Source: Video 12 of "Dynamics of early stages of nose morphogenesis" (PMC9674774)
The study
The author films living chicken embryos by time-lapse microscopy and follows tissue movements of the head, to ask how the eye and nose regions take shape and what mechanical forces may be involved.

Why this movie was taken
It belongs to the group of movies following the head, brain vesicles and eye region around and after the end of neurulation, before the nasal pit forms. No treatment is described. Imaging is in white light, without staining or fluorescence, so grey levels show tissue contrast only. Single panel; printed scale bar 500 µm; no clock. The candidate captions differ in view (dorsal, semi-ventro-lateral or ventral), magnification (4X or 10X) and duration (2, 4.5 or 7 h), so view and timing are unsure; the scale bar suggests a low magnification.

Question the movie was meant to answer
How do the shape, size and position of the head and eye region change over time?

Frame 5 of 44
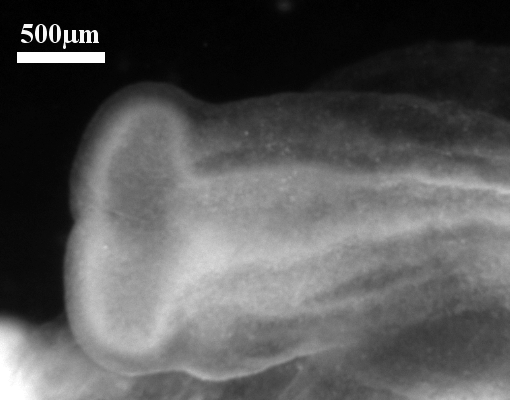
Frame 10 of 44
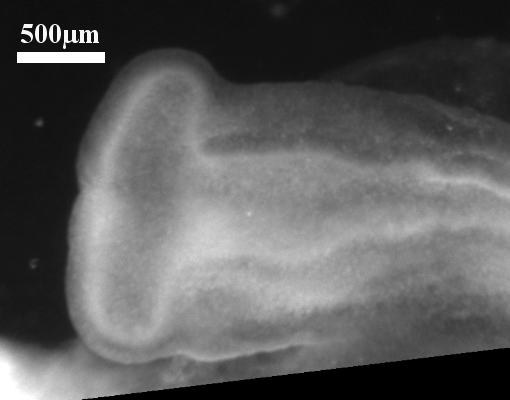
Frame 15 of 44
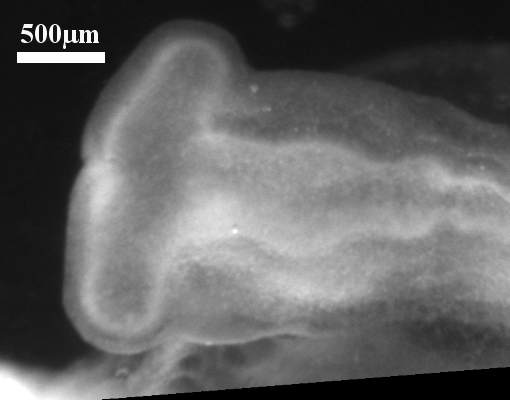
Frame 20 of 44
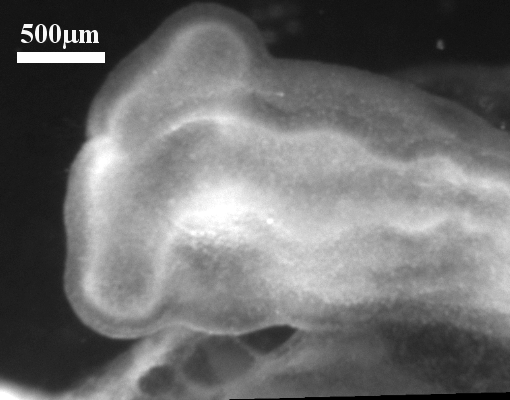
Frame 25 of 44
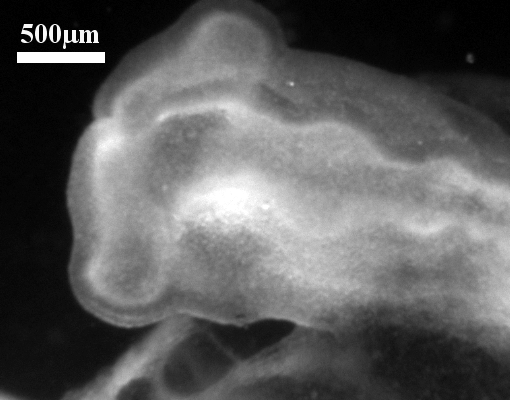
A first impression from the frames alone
Outward eye growth gives way, within a few frames, to brain-wall bulging and a new forebrain boundary. Seen: the dark midline cleft is last a short dash at about frames 13-15. Over frames 15-18 the midline wall becomes bright, the arc at the exposed vesicle's base appears, and the brain wall goes from nearly straight to scalloped. Tip-to-tip widening, steady before, then almost stalls. Known: lumen pressure in chick brain rises after the neuropores close. Inference: sealing of the anterior neuropore may change the mechanics, so that load that had lengthened the vesicles now inflates the brain chambers. Against this, contrast also rises around frames 16-18, and early head roll could reveal the arc and shorten apparent width. The outline change of the brain wall is the part contrast alone cannot make.

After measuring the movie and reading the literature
Eye bulges stop widening; no proven hand-over
In this one chick head the outward widening of the two eye bulges slows abruptly about a third of the way through the movie, but the brain wall was already bulging before that, measures of its later bulging disagree, and the moment of sealing cannot be seen, so a hand-over of growth from eyes to brain is not shown.

The tests that would decide this (depth imaging, dye timing of closure, venting the lumen) cannot be run on these movies. The first reader saw a switch within frames 13-20: eye growth stops, the midline cleft seals, the brain wall bulges. One part holds firmly, in one embryo.

The widening stalls. The distance between the optic vesicle tips grows 4.7 px per frame to frame 15 and 0.4 afterwards, with the break at 15.25. Each half, measured from the midline notch, slows too, so bending of the bar is not enough. A bright arc at the base of the upper vesicle appears at 17-19.

The claim that the wall turns from straight to scalloped at 15-18 does not hold. With grey levels normalised, the midbrain swelling and hindbrain scallop are visible by frames 8-11, and the brain widens before frame 13 at the midbrain and before 17 at the hindbrain. Whether bulging then changes pace is open, because three measures disagree: valley relief levels off near 17.5, hull depth climbs gradually, and midbrain bulge height is flat to about 16 and then rises, with a weak break at 16.25. The last one favours the reader.

Sealing cannot be timed. The dark dash fades by frame 7, returns at 11-14 and fades again, as focus or viewing angle could do, and the outline notch persists to about frame 26. Frames 14-18 also bring a large rise in brightness and fine texture and steady rotation.

Of two other movies measured, Video 13 shows eye widening slowing by two thirds at frame 26 with no open cleft, while its chamber had begun to widen faster earlier. Video 9 shows no clear stall; head width, area and rostral top rise together. A hand-over at sealing is seen in neither.

The source paper ties closure to brain dilation and to faster eye extension, the opposite sign. It prints four frames of this movie in Fig. 5d without measuring the stall. The best-fitting caption is not the closure caption.

In print, chick optic vesicle elongation belongs to about the 6-10 somite window, and pressure-driven brain expansion follows closure. I infer that this embryo reaches the end of elongation and its vesicles wind backwards, with some projection effect. The cause is untested, and what is left as new is only how sharp the stall is in one embryo.

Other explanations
1) Projection: roll or yaw, or a vesicle swinging out of plane, shortens apparent width and reveals the arc. For: rotation through 13-18, upper-half direction 31 -> 55 deg, arc appears with the texture rise. Against: both halves slow together (weak, since bilateral swing would also do this). Depth was not imaged, so it cannot be excluded. About 22%.
2) Sealing raises lumen pressure and redirects load from eyes to brain chambers (first reader). For: pressure drives brain expansion after closure (PMC7618324); midbrain bulge measure (c) rises after 16 and arc onset is near the stall. Against: bulging and brain width rise before the dash is lost; two of three relief measures show no acceleration; dash is no sealing clock; the author reports faster eye extension at closure; 0 of 2 measured movies show it. About 10%.
3) Slowing of this embryo in saline or a change of mounting. For: midbrain width stops growing at 13 and whole-head motion falls after about 26; embryos are kept without medium for 6-15 h. Against: a placode forms later and the wall still deforms. About 10%.

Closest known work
PMC9278851 (opened by passages), nearest for the eye: measures chick optic vesicle tip-to-tip distance, elongation by tissue deformation in about the 6-10 somite window; same quantity, no abrupt stall in the passages I read. PMC9674774 (source, opened): same closure-dilation link, but claims accelerated eye extension and measures no stall. PMC7618324 (opened by passages): lumen pressure thins and expands the chick hindbrain after closure and intubation from HH11 inhibits this; same pressure idea and venting test, no optic vesicle length in those passages. PMC7618325 (title and abstract only): lumen pressure control in chick brain. Garcia et al. 2017, seen only as a reference in a check. What is left as new: only the sharpness of the stall in one embryo.

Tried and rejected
Unguided wall trace followed the head outline and was discarded; the guided trace used hand-set seed lines, weak in frames 1-6. Ectoderm outline rejected for tip distance because it meets the frame edge late; inner rim used with hand guesses. Left edge in Video 9 touches the image border. Wedge angle unreadable in frames 1-7 and 21-25. Cleft contrast rejected as sealing clock; change points for curvature, angle, direction and midwall brightness unresolved. My first draft said that wall bulging levels off with the eyes; withdrawn, since only one of three relief measures shows it. Not possible here: 3D roll, dye test of closure, vented embryos.

